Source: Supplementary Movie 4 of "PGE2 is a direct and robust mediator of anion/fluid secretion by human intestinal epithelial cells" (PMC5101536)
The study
The authors grow organoids, three-dimensional cultures of intestinal epithelial cells, from human biopsies. They add candidate endogenous secretagogues, inhibitors or cytokines and use changes in organoid cross-section area as a readout of fluid transport across the epithelium. Most organoids came from uninflamed mucosa of Crohn's disease patients; the donor for this movie is not stated.

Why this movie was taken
It is one of a set of six time-lapse movies, each testing a different endogenous mediator. Here a jejunal organoid, 3 days after passage, is given vasoactive intestinal peptide (VIP, 10^-6 M), which acts through a Gs-coupled receptor. Single panel, phase contrast, no fluorescent marker, 37 °C and 5% CO2. The printed clock runs from 0 hr 00 min to 1 hr 00 min; the methods give 1-min image intervals, although the file holds about 183 distinct frames. The exact moment of VIP addition relative to the first frame is not stated. Scale bar 100 µm.

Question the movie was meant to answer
Does the size or shape of the organoid change after VIP is added, and if so, how and over what time?

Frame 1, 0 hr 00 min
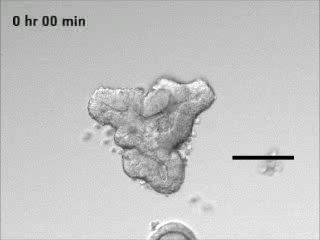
The jejunal organoid is a closed sheet of polarized epithelium: its basolateral membranes normally face outward to the gel and medium, and its apical membranes enclose a sealed lumen. VIP, which enteric neurons release in the gut, reaches its basolateral receptors (mainly VPAC1 in intestinal epithelium) directly from the medium. Gs then raises cAMP, and PKA opens apical CFTR. Basolateral NKCC1 loads chloride and potassium channels sustain the driving force, so chloride and bicarbonate enter the lumen, with sodium and water following. Tight junctions hold that fluid in, so secretion should inflate the organoid. The experiment tests whether VIP alone can drive this in human epithelium, without nerves or immune cells.

At clock zero, the epithelium looks uninflated. The organoid, about 200 µm across, is folded into several thick-walled lobes with deep clefts between them, and its lumen shows only as thin lines and a narrow slit in the lowest lobe. The walls, roughly 30 µm thick where they can be traced, suggest tall columnar cells under little luminal pressure. Small round bodies outside are probably shed or dead cells. A neighbour, partly in view, already has a rounded wall around a wider lumen, so baseline filling probably varies. Because the time of VIP addition is unknown, this may not be a strictly unstimulated state.

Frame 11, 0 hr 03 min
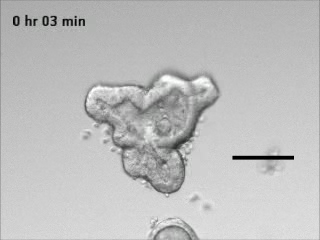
The epithelium has begun to secrete, and fluid is opening its lumen and pushing its wall outward within the same few minutes. A cavity is already open in the largest lobe at 1 min and widens through 3 min, while the lumen line in the left lobe broadens. The wall beside the cavity thins from roughly 30 to 15-20 µm, most of it in the first minute, probably as pressure flattens columnar cells and smooths folds. Early salt loss could also shrink cells slightly. A rounded body at the cavity's base may be shed cells or a fold seen end-on.

Each side tip advances about 6-7 µm, widening the organoid by some 13 µm, and its cross-section grows by nearly 10%. The clefts persist and part of the fluid fills space freed inside the folds, so area probably still underestimates this first phase. The lowest lobe's tip advances only about 3 µm and its slit becomes harder to see, perhaps because it moved out of focus. The focal plane does shift, which could add a few micrometres to the outline and exaggerate the opening, but cannot easily explain wall thinning with this much outward movement. The neighbour's edge also advances, consistent with a shared stimulus. The speed fits VIP-cAMP-CFTR signalling, though this movie alone cannot identify the channel.

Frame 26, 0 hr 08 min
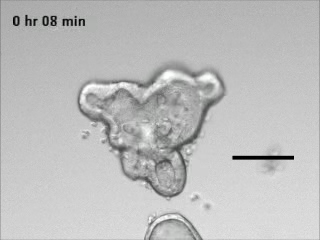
The epithelium keeps secreting, and fluid now fills its side lobes as well as the main lumen while the outer edge goes on advancing. Between 3 and 8 min the organoid widens from about 215 to 237 µm, near 4 µm per minute, and lengthens by roughly 15 µm. It expands gradually with no plateau yet, implying that net secretion still exceeds absorption and leak.

The lowest lobe's slit reopens by 4 min and becomes an oval cavity about 30 by 45 µm, while the left and right tips gain rounded lumens. These spaces may connect with the main cavity, or each lobe's cells may secrete locally; one focal plane cannot tell. The main cavity's right wall thins further, to roughly 10-15 µm, whereas the tips stay thicker. If they are crypt-like buds, tightly packed columnar cells may make them stiffer.

The upper cleft persists, so the folds have only partly opened. The neighbour also enlarges and its wall thins, strengthening the case for a shared VIP response, although without an untreated control here.

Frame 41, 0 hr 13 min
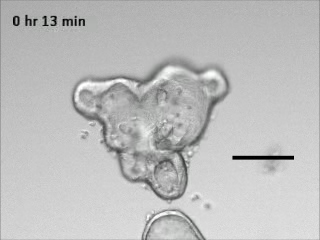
The epithelium is still secreting faster than it absorbs or leaks, and the organoid swells steadily from about 237 to 254 µm wide and lengthens by roughly 10 µm. Both side tips move outward while the cell debris in the surrounding gel barely moves, so this is expansion rather than drift. The width gain, about 17 µm against 21 over the previous five minutes, is slightly smaller, but that need not mean VIP signalling is fading: a larger lumen needs more fluid for each added micrometre, and taut walls may resist more.

Filling now visibly reshapes the smaller compartments. The left tip's lumen widens, the scalloped wall below it smooths outward, and the lowest lobe's cavity broadens as its wall thins slightly. Cells are probably flattening there as folds take up slack. The upper cleft still indents the lumen, so some folded epithelium remains in reserve. Sustained growth without collapse suggests that the junctions are still holding. The neighbour swells too.

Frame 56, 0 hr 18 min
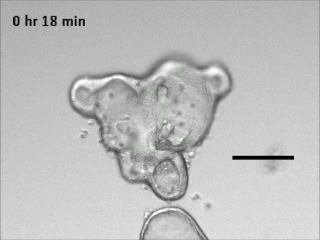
The epithelium keeps secreting, but the organoid now widens more slowly, from about 254 to 264 µm, compared with roughly 21 and then 17 µm over the two preceding intervals. A larger lumen alone would slow widening by only about a tenth at this size, so geometry probably isn't the whole explanation. Cross-section area slows much less than width, by about a sixth, so part of the change is that growth is shifting from the side tips to the body. Stiffer walls, rising leak or absorption, or slightly declining secretion could contribute, and width is only a rough proxy for volume in such a lobed organoid.

Fluid is also still unfolding the sheet unevenly. The upper dome moves outward by about 8 µm and each side tip by about 5, while the lowest lobe's outer end hardly moves even as its cavity widens slightly. The upper cleft becomes shallower, and a clear pocket widens beside the folded tissue at the base of the main lobe, so slack is probably being drawn into the wall. The neighbour also keeps expanding, and neither organoid shows collapse or a plateau.

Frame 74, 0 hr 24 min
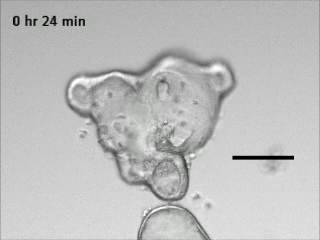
The epithelium is still secreting more fluid than it absorbs or leaks, and the organoid widens by another 10 µm or so, to about 275 µm. That is close to 1.7 µm per minute against 2 in the previous interval, so the earlier slowing has eased. Secretion is therefore not obviously shutting down, and the organoid shows no collapse or plateau.

The main body takes up most of the new fluid. Its dome rises by about 5 µm, its flanks bow outward, and the clear pocket above the basal fold keeps opening. The side tips travel outward without clearly enlarging their own lumens, so the expanding body probably carries them. If the lumens share one pressure, wall tension rises with radius, so small, thick-walled buds would stretch less than the broad, thin wall.

The lowest lobe's cavity widens only slightly and its outer end stays put, while the expanding neighbour narrows the gel gap from about 12 to 8 µm. Compressed gel might resist that lobe, but it was already nearly stationary earlier.

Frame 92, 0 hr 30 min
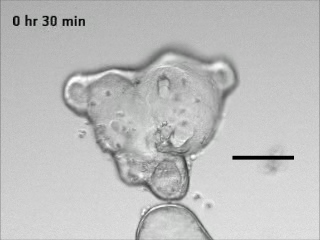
The epithelium sustains net secretion half an hour into the recording, and the organoid widens by another 9-10 µm, to about 284 µm. At roughly 1.6 µm per minute, this almost matches the previous interval. For an approximately round lumen, a steady outward speed means similar net fluid flow per unit of wall area, so the response is not clearly fading. VPAC1 can desensitize in other cells, but saturating VIP probably still keeps cAMP high enough to drive secretion here.

The growing lumen is now opening the upper cleft: its dark inner edge shortens and retreats toward the outer wall as the dome rises by about 6 µm, so the left and main lobes look more like one chamber. The basal fold also thins and spreads, probably giving up slack epithelium. The side tips are carried outward with little change in their lumens, and the lowest lobe's end stays put. Debris beside the left flank shifts slightly outward, suggesting that the expanding body pushes on the gel.

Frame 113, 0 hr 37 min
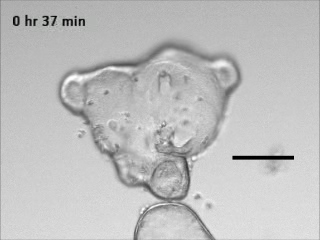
The epithelium keeps secreting at nearly the same pace, widening the organoid by about 10 µm to roughly 294 µm. At around 1.5 µm per minute, this is barely below the previous interval, with no pause or collapse. Chloride entry through NKCC1 is therefore probably keeping up with apical exit, and the junctions still retain most of the fluid.

The main sheet now seems to be stretching as well as unfolding. Small bodies on opposite sides of the main chamber spread apart by about 5%, much as the main body itself widens by about 4%; the whole organoid, tip to tip, widens slightly less because its buds hardly grow. If these bodies are attached to the wall, as their outward movement suggests, the cells between them are probably flattening and enlarging their surfaces. One small clump in the left half does the opposite: it had been travelling outward, but now turns and drifts about 9 µm toward the chamber's middle. It is therefore probably shed cells carried by moving luminal fluid rather than wall.

The dome rises about 7 µm and carries the remaining upper cleft outward, while the side tips ride along without clear enlargement. The lowest lobe's end stays put, and the neighbour continues to expand toward it.

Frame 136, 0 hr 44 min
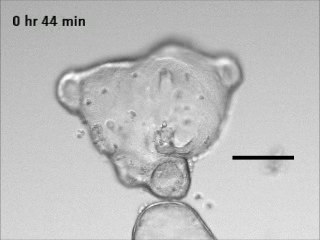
The epithelium is still secreting more than it absorbs or leaks, but expansion has eased: the organoid widens by about 9 µm to roughly 304 µm, near 1.3 µm per minute against 1.5 before. The same net fluid delivery into a larger body would produce about this much slowing, since the cube of the width keeps rising at an almost unchanged rate. Weaker net secretion, rising back-leak or a tauter wall are therefore not needed to explain it, and it is not a plateau.

Fluid pressure is erasing more of the boundary between the left and main lobes. The cleft's inner shadow fades and the roof straightens as the dome rises about 7 µm, so the two now look like one chamber. The small clump drifts on by about 9-10 µm toward the chamber's middle, while bodies near the left wall move outward. It is probably shed cells floating in the luminal fluid, whereas the others, spreading by 4-5% in step with the main body, are more likely wall-bound and report stretching.

The side tips keep their size, the lowest lobe's end stays put, and the neighbour swells on.

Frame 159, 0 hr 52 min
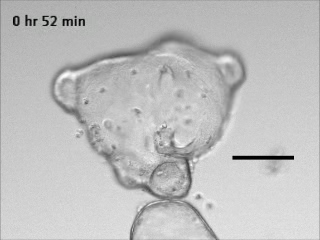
The epithelium is still driving net fluid into the lumen, and the organoid widens by about 10 µm to roughly 314 µm. At 1.2-1.3 µm per minute, this matches the previous interval, so the earlier easing has not become a progressive decline. If the body is roughly round, each wall advances about 0.6 µm per minute, equivalent to some 3-4 µl per cm² of epithelium per hour after absorption and leak. Continued chloride loading and intact junctions probably sustain this.

The dome rises about 7 µm and the roof above the old cleft straightens further. Wall-associated bodies spread by about 4%, keeping pace with the main body, which again suggests cell stretching; the tip-to-tip gain is nearer 3% because the buds add little. The central clump keeps drifting against that spread and appears to turn, which favours shed cells floating in the lumen.

The side tips ride outward without enlarging, and debris on the left flank moves outward with the gel. The swelling neighbour now nearly touches the lowest lobe, whose end still hardly moves.

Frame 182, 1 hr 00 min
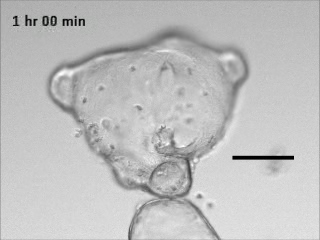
The epithelium is still secreting more fluid than it absorbs or leaks as the recording ends, and the organoid widens by about 10 µm to roughly 324 µm. At about 1.2-1.3 µm per minute, the pace has nearly held since the easing near 44 min, with no plateau or collapse. Over the hour its cross-section has grown about 2.3-fold, as expected for sustained cAMP-driven chloride secretion behind intact junctions. Attribution to VIP and CFTR still needs an untreated control and inhibitors.

The dome rises about 7 µm. Wall-associated bodies spread by 3-4%, in step with the main body, so the wall is probably still stretching modestly. The clump keeps drifting inward, consistent with floating shed cells.

The basal fold and a remnant of the upper cleft persist, so some slack remains. The side tips keep their size. The neighbour now appears to meet the lowest lobe, whose end shifts slightly inward, perhaps because it is being pushed.

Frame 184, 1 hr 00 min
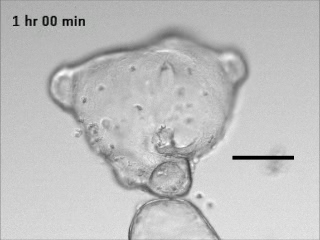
The organoid shows no change here: the flanks, side tips, basal fold, floating clump and contact with the neighbour all hold their places. The clock still reads 1 hr 00 min and this view repeats the same exposure as the one before, so no experimental time separates them. The stillness is therefore not evidence of a plateau, and it gives no sign that VIP signalling has faded.

The recording thus ends with the epithelium distended and its junctions still holding the fluid, while secretion was outpacing absorption and leak up to the last interval that could be measured. How long the cells could sustain this, and whether wall tension, back-leak or receptor desensitization would eventually stop the swelling, remains unanswered by this movie.

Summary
The jejunal epithelium is a sealed secretory sheet. VIP probably acts on basolateral Gs-coupled receptors and raises cAMP to open apical CFTR. NKCC1 supplies chloride, sodium and water follow, and tight junctions keep the fluid in the lumen. The movie shows only the mechanical result.

At 0 min the organoid is about 205 µm wide, folded and thick-walled, with slit-like lumens. A cavity opens within about 1-3 min while the side tips already move outward. Filling then spreads to the side lobes, and width reaches about 254 µm at 13 min, 284 µm at 30, 304 µm at 44 and 324 µm at 60. Widening is fastest in the first 8 min, at about 4 µm per minute, and settles to 1.2-1.3 µm per minute. Walls thin, and the upper cleft almost disappears as the left and main lobes become one chamber. Net secretion therefore exceeds absorption and leak throughout, with no plateau or collapse. The neighbour also swells, and its wall thins.

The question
Yes: both size and shape change. The outline encloses about 9% more area by 3 min, 40% more by 13 min, 75-80% more by 30 min and about 2.3 times the starting area at 60 min. The folded, lobed organoid becomes a broad, thin-walled chamber that keeps its buds. Internal opening and outward growth both show within 1-3 min, cleft loss is clear between 30 and 44 min, and growth continues to 60 min.

The movie answers the descriptive question clearly for this organoid, but attribution to VIP only partly. In the companion movies, imaged for the same hour, the serotonin and bradykinin organoids grow by only 3-5%, so handling alone does not inflate every organoid. The histamine organoid levels off near 1.2-fold and the acetylcholine one near 1.4-fold, whereas the prostaglandin E2 organoid, like this one, is still growing at about 2.4-fold. That fits a sustained cAMP drive, but each is a single, different organoid. There is no untreated control or inhibitor in this movie, and the time of addition is unknown, so the true lag and the final size cannot be determined.

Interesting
1. The side buds ride outward with little lumen growth while the main wall stretches. If they are crypt-like, small radius and packed columnar cells could protect them from strain. The difference is clear; the cause is a guess. Stain LGR5/OLFM4 and actomyosin, then repeat with myosin inhibited.

2. Widening slows, yet the cube of the width rises at a nearly constant rate from about 18 to 60 min. Net fluid gain may therefore be steady, with the slowing mostly geometric and no sign of receptor desensitization. Confidence is moderate, because a lobed, unfolding body is not a sphere. Three-dimensional imaging with membrane and luminal dyes would measure true fluid volume and separate unfolding from cell flattening. A small clump that drifts outward until about 30 min and then inward probably marks fluid moving inside the lumen.

3. The lowest lobe's cavity changes from a slit to an oval and then a near-circle, while its tip retreats about 4 µm after 30 min as the neighbour closes in. Contact may deform the lobe, or the main body may pull it inward. Overlap in depth could mimic contact, so confidence is low. Image an isolated organoid, ablate the neighbour, or inject dye to test whether the lobe's cavity joins the main lumen.

